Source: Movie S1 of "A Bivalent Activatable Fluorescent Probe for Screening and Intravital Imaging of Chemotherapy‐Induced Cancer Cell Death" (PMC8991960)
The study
The authors make Apotracker Red, a cyclic peptide carrying a red dye, designed to light up when it binds phosphatidylserine exposed on apoptotic cells. They test it in cultured cells and in mice with mammary tumours.

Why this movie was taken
It is part of the intravital two-photon imaging of MMTV-PyMT;ACTB-ECFP mice, whose tumours are exposed by skin flap surgery. Mice were either untreated or given cisplatin (10 mg/kg, intraperitoneal) 72 h before intravenous Apotracker Red (650 ng); which condition this file shows is not stated. Channels recorded: ECFP, second harmonic generation and Apotracker Red. The paper's figure shows these as cyan, magenta and red; the movie's colours look different and have no key, so which colour is which channel is unsure. Single panel. The printed clock runs from 0 to 200 min over 32 frames, about 6.5 min apart if evenly spaced. Scale bar length not stated.

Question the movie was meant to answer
Is there probe signal in the living tumour, where is it, and does it change during imaging?

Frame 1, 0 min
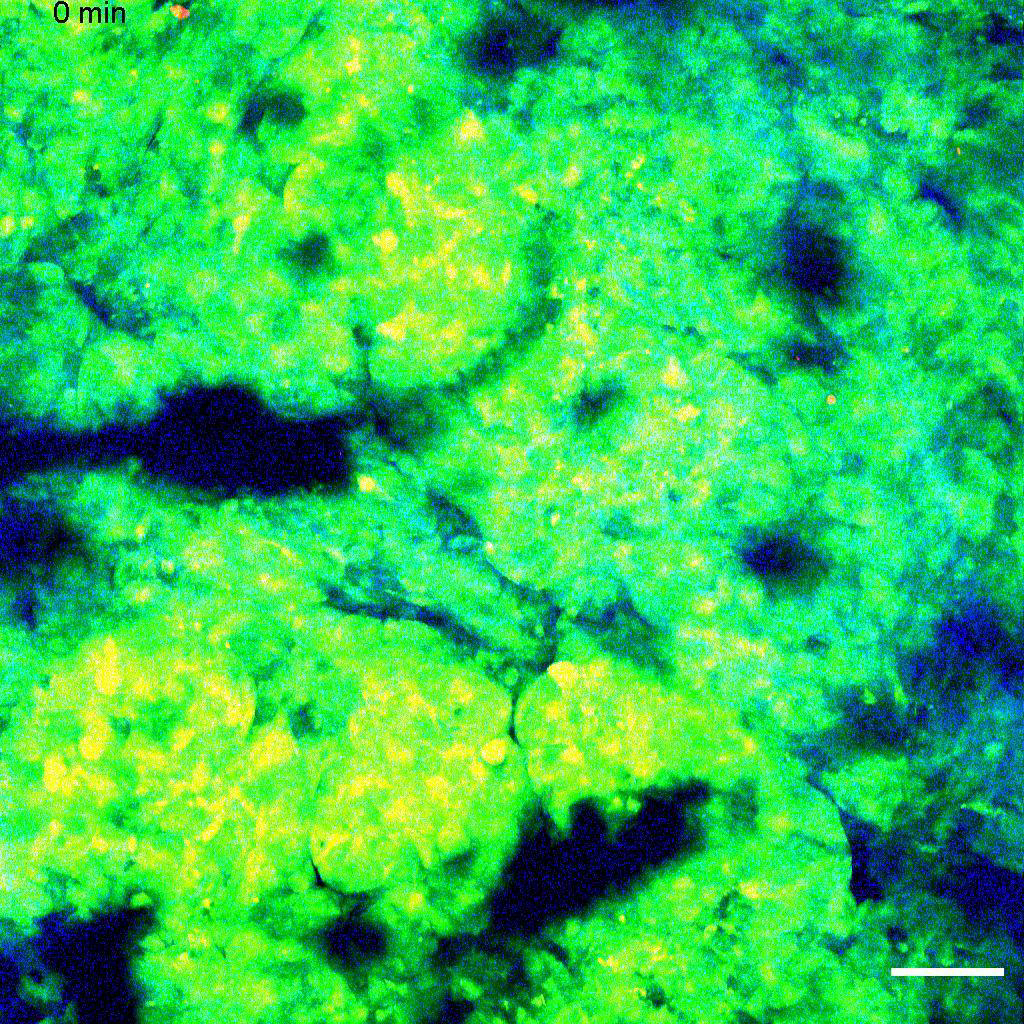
This is a living mammary carcinoma whose cells, driven by the PyMT oncogene, crowd into rounded epithelial nests, with wavy collagen bundles draped over and between them. The bundles appear in one channel only, so that channel is almost certainly second harmonic, and the plane probably lies near the tumour's collagen-rich surface. The actin promoter drives ECFP in tumour and host cells alike, so the broadest signal is probably ECFP. That leaves the third channel for Apotracker Red. It also outlines whole nests, perhaps through ECFP bleed-through, autofluorescence or unbound probe, so brighter cells inside nests are not safe evidence of binding.

Healthy cells use flippases to keep phosphatidylserine on the inner membrane leaflet. In apoptosis, caspases inactivate flippases and activate the scramblase Xkr8, exposing the lipid as an "eat me" signal for phagocytes (PMC12592367). Cisplatin can trigger this by crosslinking DNA. Apotracker Red should mark such cells until they are cleared, although necrotic cells and some viable tumour cells expose the lipid too.

The tumour is densely cellular and intact, with smooth-edged nests across narrow clefts. One nest sends lobed projections into an unlabelled space, possibly a cystic lumen. One compact spot at the upper field edge is far brighter in the presumed probe channel than its neighbours and is the best candidate for a dying cell or debris. Widespread death is not evident, and this frame cannot reveal whether cisplatin was given.

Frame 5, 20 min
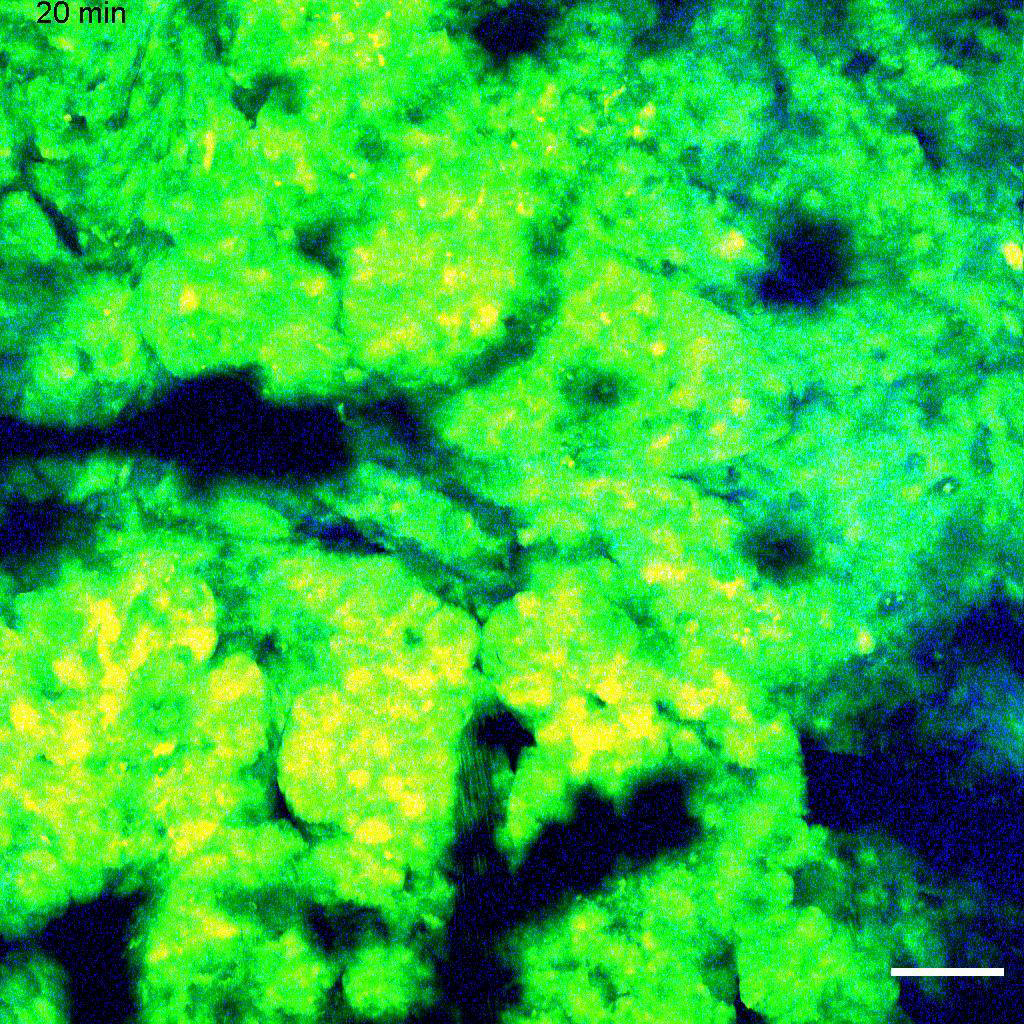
The tumour nests drift together, by a little over half a scale bar in 20 min, and no wave of cell death accompanies the movement. Upper and lower nests follow nearly the same path and keep their smooth outlines, which fits passive movement of the exposed, breathing tissue rather than migration, where cells would rearrange. The draped collagen seen at the start fades over most nests in second harmonic, so the plane is probably also sinking deeper into the tumour.

A cleft between two neighbouring nests comes into view mostly within the first 5 min, then persists. Because its flanking nests move alike, a new section explains it better than true separation. From 10 min it shows faint parallel ECFP-positive strands without clear second harmonic signal, so they are more likely elongated cells or processes than thick collagen, though scan artefact is possible. The cleft joins the space I called a cystic lumen, which now looks at least as likely to be interstitial. Several diffuse dark patches barely move while the nests pass them; some are dark in second harmonic too, as shadows from overlying vessels or tissue would be.

The probe-like spot at the field's edge is gone by 5 min, in the direction of the drift, so its loss is not clearance. I see no convincing progressive Apotracker Red accumulation.

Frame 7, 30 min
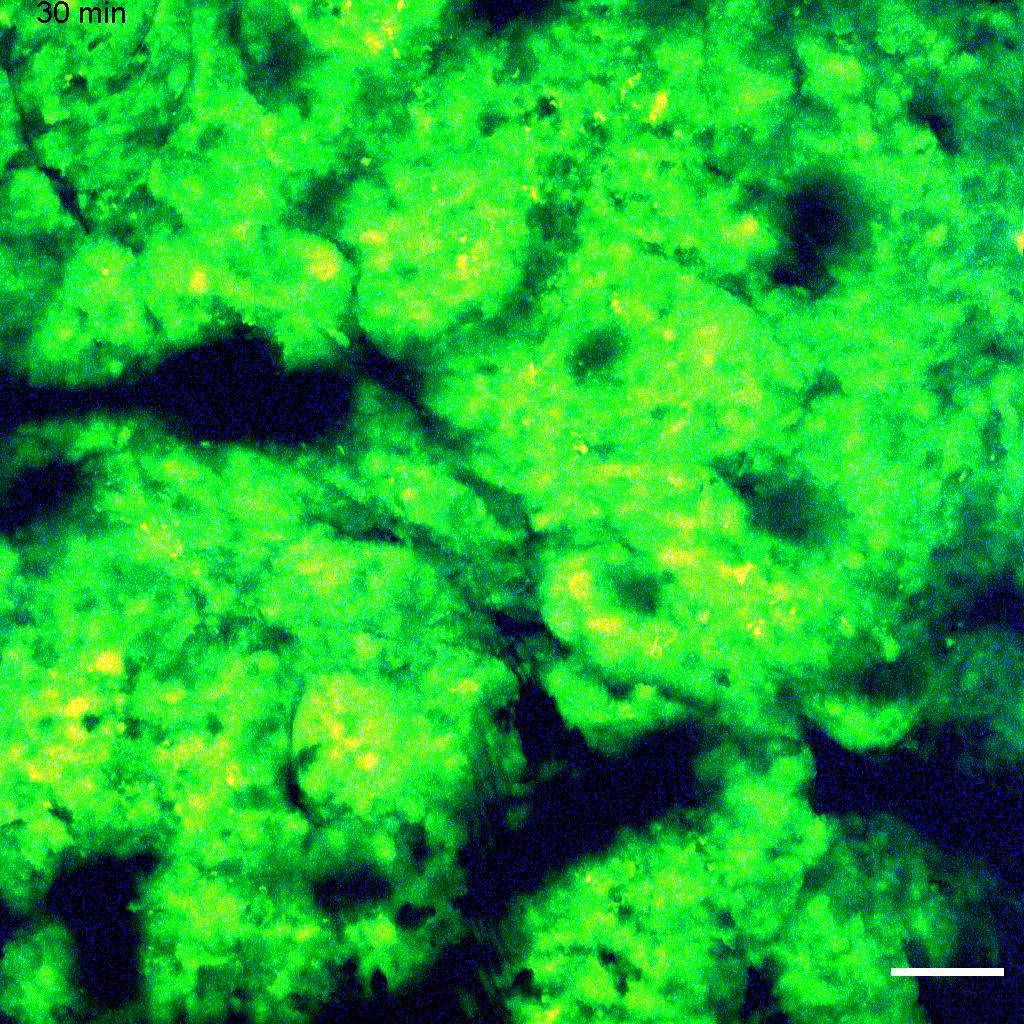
The tumour nests now appear at a different depth, and the change is too quick and too widespread to be cell turnover. From 20 to 25 min they hold nearly the same arrangement; by 30 min the lower nests have lost their clusters of brighter cells together, and the lobed edge facing the open space has become a smoother flap. Apoptotic clearance would remove cells one by one. ECFP and second harmonic signal both fall and collagen bundles are no longer distinct, so the plane has probably gone deeper, below the tumour's collagen-rich surface.

One nest now shows a diffuse unlabelled core beside brighter cells, faintly emerging at 25 min. It could be an acinar lumen, a vessel, a necrotic pocket or a shadow; I see no ring of probe-like signal to favour death. The cleft beside this nest now runs from the strand-rich stroma into the large space, strengthening the interstitial interpretation. Fine bright specks remain sparse. Falling signal in the brighter cells therefore cannot be read as Apotracker Red loss, and no progressive uptake is evident.

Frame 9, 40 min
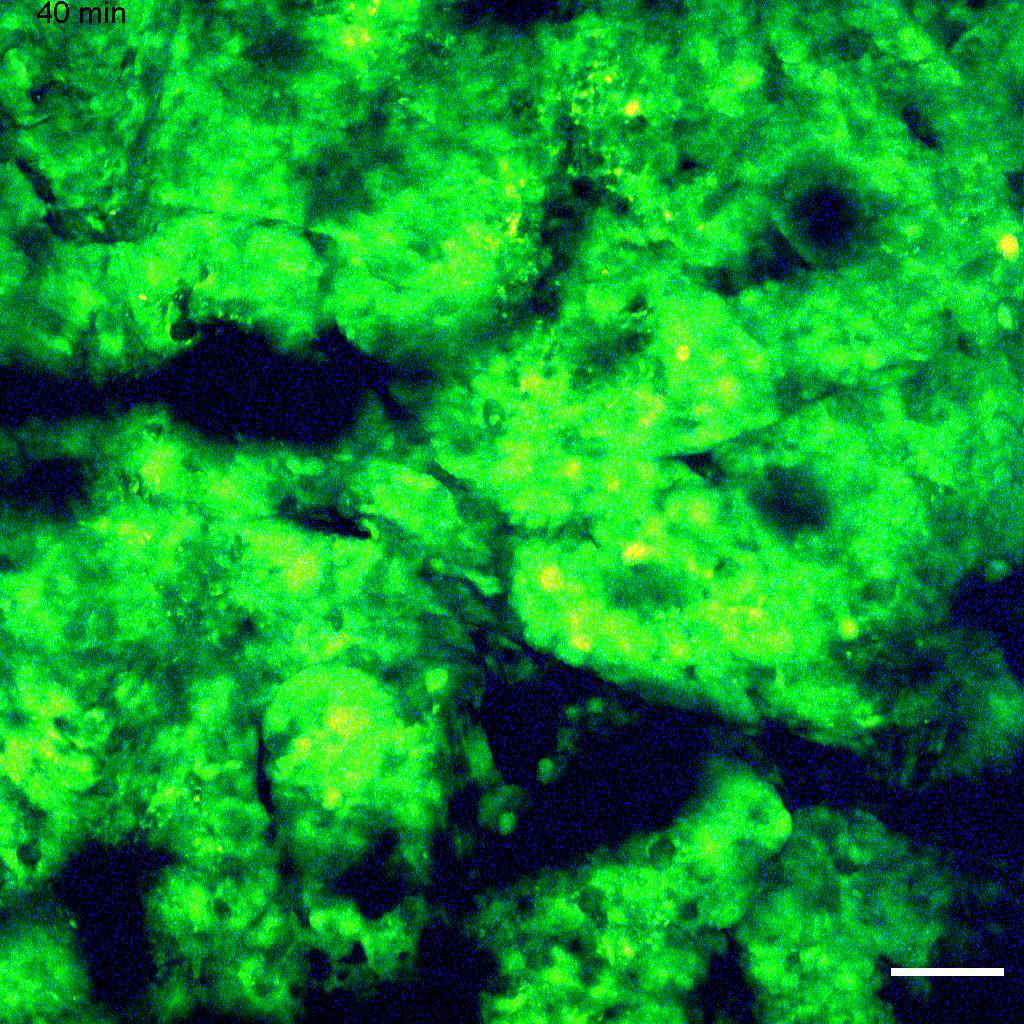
The tumour keeps shifting through the imaging plane, and probably deeper tissue comes into view, because ECFP keeps dimming and the surface collagen is now absent from second harmonic. The flap below the cored nest is nearly gone by 35 min, leaving a few dim cells; loss of a whole sheet within 5 min fits a changed section far better than death and clearance. By 40 min the gap holds separate rounded and elongated ECFP-positive cells, some in a loose chain. They are probably stromal or immune cells, which further favours an interstitial space, although shed tumour cells are possible.

Between 35 and 40 min the nest and its bright rim cell slide sideways together, but its dim core stays nearly in place and grows paler. That weakens my lumen or necrosis reading and favours a shadow or an obliquely cut cavity.

Fine specks line a widening cleft between the upper nests, and a few compact bright cells stand out. They could be probe-labelled cells, debris or autofluorescent phagocytes, but the plane shift prevents me from calling this Apotracker Red accumulation.

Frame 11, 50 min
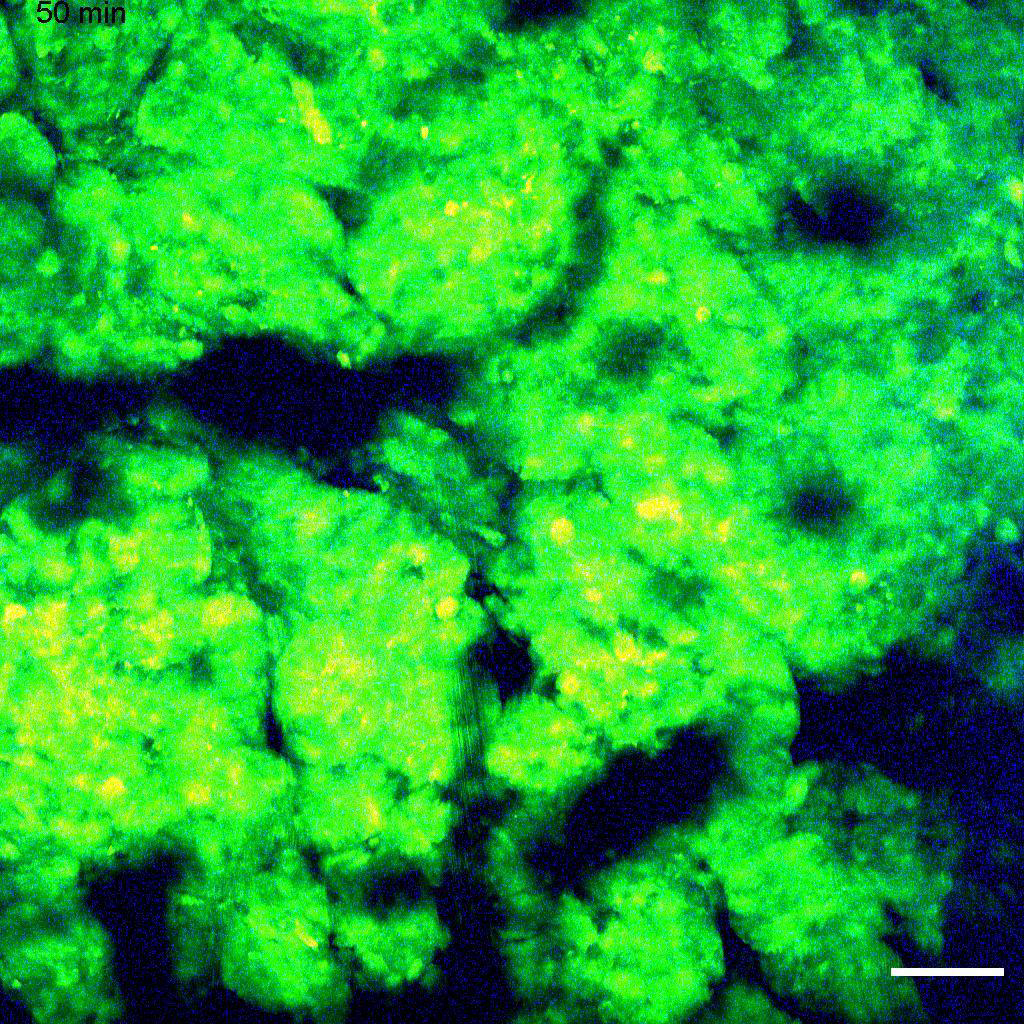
The tumour holds nearly the same arrangement until 45 min, then shifts abruptly by 50 min. During the quiet phase, the loose cells in the interstitial gap barely move, so they are probably anchored to matrix or resting rather than crawling quickly. One large, dim cell holds a brighter body, which could be a nucleus, an overlapping cell or material taken up by a phagocyte; another looks ring-like, perhaps around a vacuole or an unlabelled nucleus.

By 50 min those cells are out of view, tumour tissue again bridges the gap, and the lower nests regain clusters of brighter cells beside a cleft with parallel strands. This resembles the earlier section, and supports a depth change rather than clearance as the cause of their loss. The dark patches, including the nest's core, shift sideways together while nearby bright cells take a different path, strengthening the shadow reading.

The brighter cells and an elongated body in an upper nest appear together with a broad rise in tissue signal, so I can't read them as Apotracker Red uptake.

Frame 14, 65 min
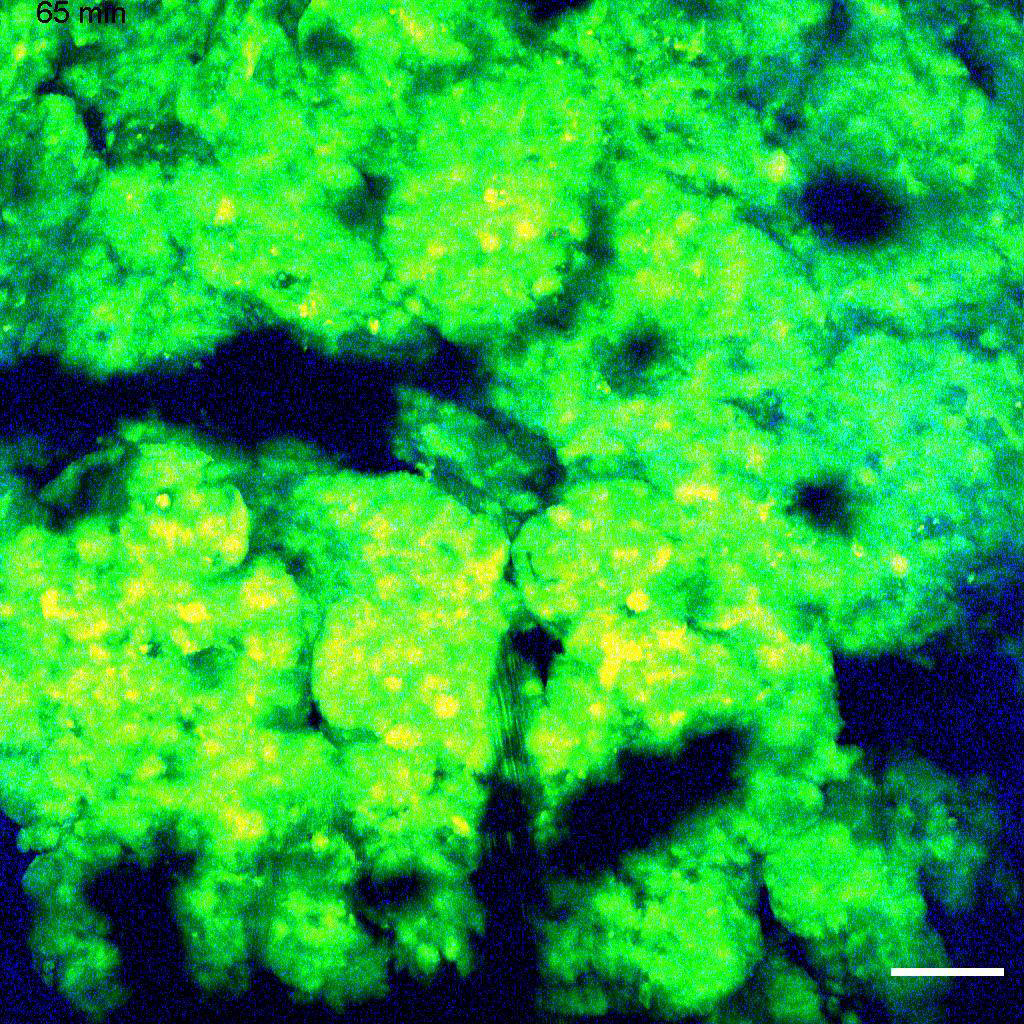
The tumour settles into a new position, so individual cells can be followed for the first time in a while. The nests shift once between 50 and 55 min, then drift only slightly to 65 min. In the nest beside the strand-filled cleft, one round bright cell and the cluster next to it persist throughout without shrinking, breaking up or leaving. That suggests stable, ECFP-rich or mildly labelled cells rather than cells in late apoptosis, although exposed phosphatidylserine alone need not change their shape.

The lower nests appear brighter in several channels, second harmonic included. A return to a shallower plane is the simplest cause, because bound probe would not raise second harmonic and should be patchier.

The strands now tilt and curve along the cleft and are confined to it, which favours real structure over scan artefact. They show in ECFP but give no clear second harmonic signal, while collagen elsewhere does, so elongated cells or their processes fit better than thick collagen. The nests moved well past several dark patches that barely moved, further supporting shadows; the slot-like gap's blurred edges suggest it may be partly shadowed too.

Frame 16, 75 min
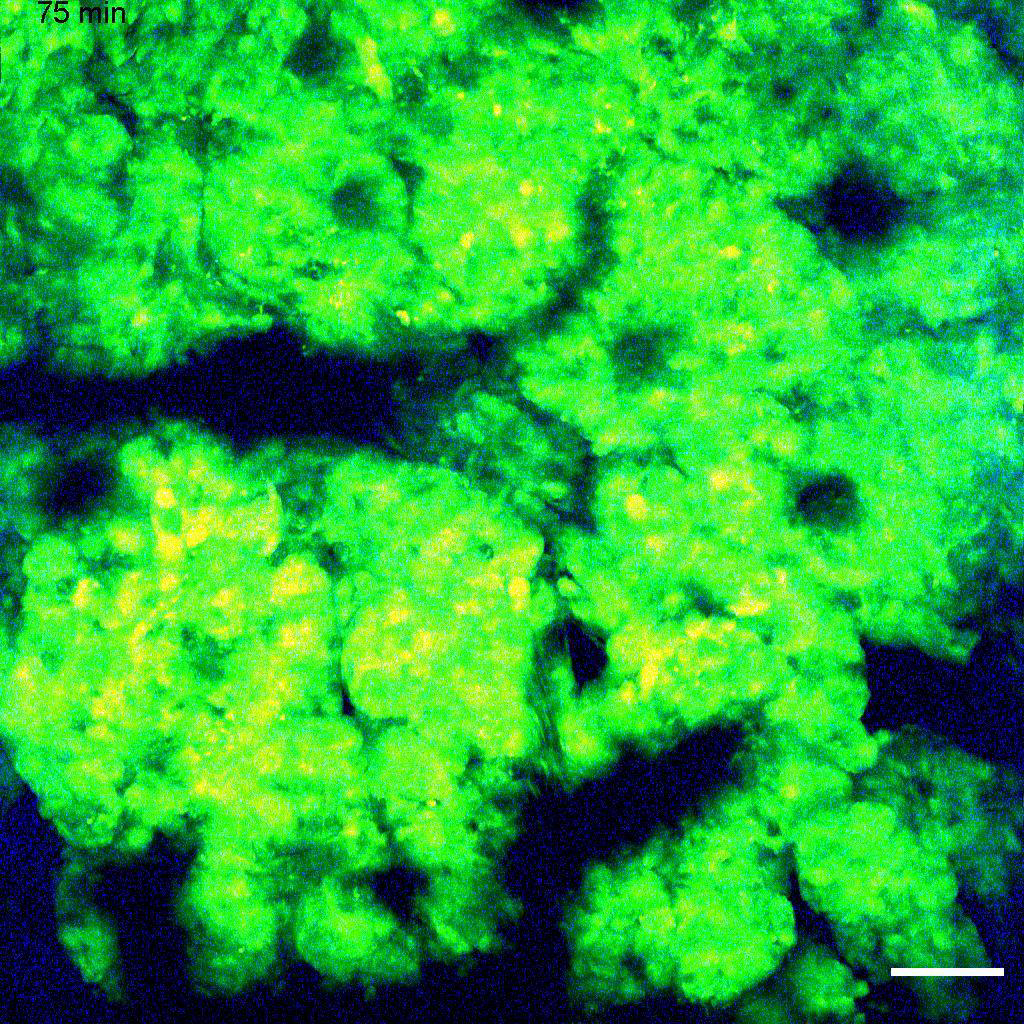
The tumour is slipping through the imaging plane again, and the lost and regained bright cells are best explained by that movement. By 70 min the round bright cell I followed beside the strand-filled cleft is no longer identifiable, its nest has lost its rounded upper outline, and the cleft has widened. Second harmonic signal dips at the same frame, which suggests a brief move deeper. Many cells changing together argues against clearance of one apoptotic cell; how long that cell survived is now unknown.

By 75 min the lower nests have shifted sideways, and their bright clusters stand out again. The strands move with them and fan out at the cleft's base, so they belong to the tissue between the nests, probably as elongated stromal cells or processes, because second harmonic shows no matching collagen. Small rounded cells near the cleft's upper end could be stromal, immune or tumour cells.

One lower nest now shows elongated and curved bright cells at its edge, possibly flattened tumour cells or macrophages. Several dark patches and much of the slot-like gap stay put as the nests slide past, strengthening the shadow reading. Specks remain sparse, with no convincing gain in Apotracker Red.

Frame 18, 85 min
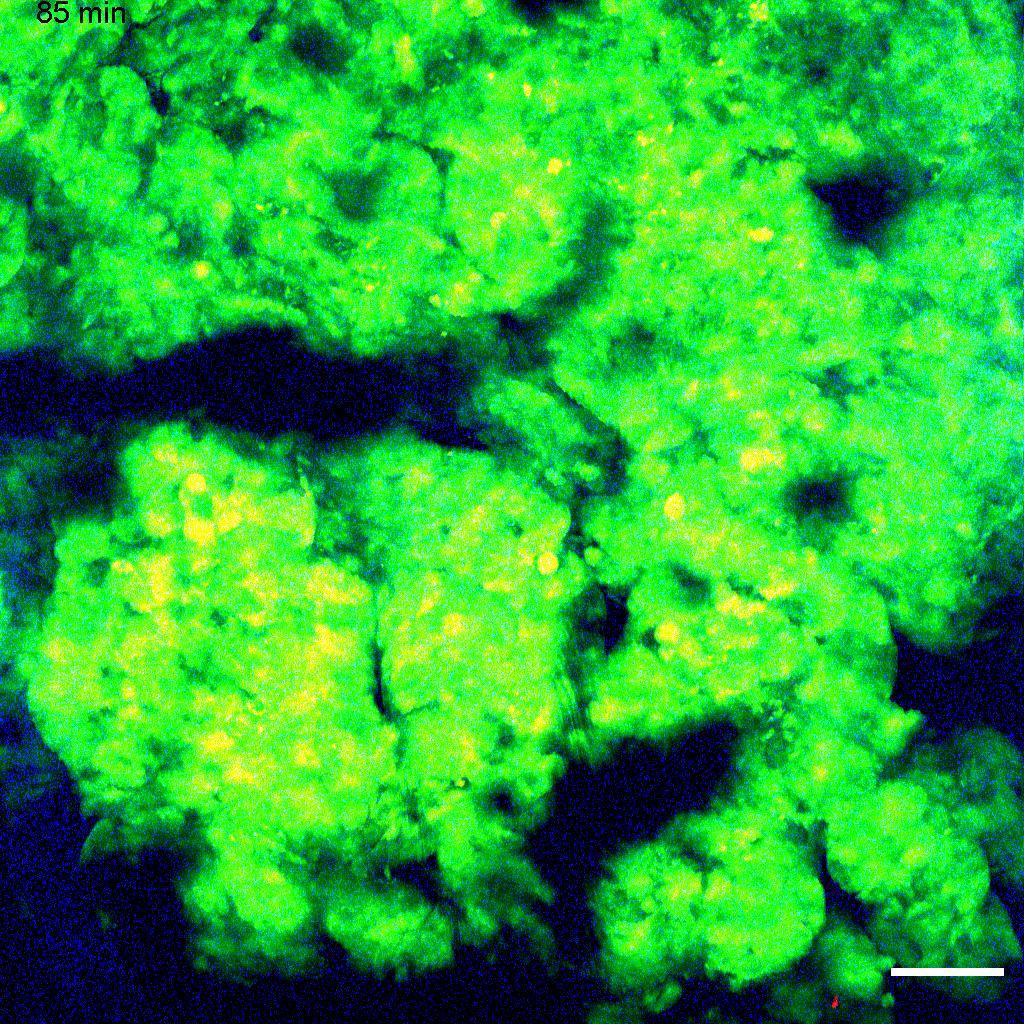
The tumour drifts sideways past the imaging plane, mostly by 80 min, but several cells can now be matched through the movement. In the lower nests, a bright cell beside the cleft and a cluster around a small unlabelled centre keep their arrangement to 85 min. They show no obvious fragmentation, which argues against late apoptosis over these 10 min but not against early phosphatidylserine exposure.

At 80 min a tiny, spectrally distinct speck with little apparent ECFP signal enters at the field's edge, below a lower nest, and moves with the tissue by 85 min. It is the clearest Apotracker Red candidate so far, perhaps an apoptotic fragment, though dye aggregate or autofluorescent debris is possible. It came from outside the field, so it isn't evidence of new binding.

By 85 min, granular ECFP-positive material is visible where nests border the slot-like gap; it could be cell fragments, but obliquely cut cells are equally plausible.

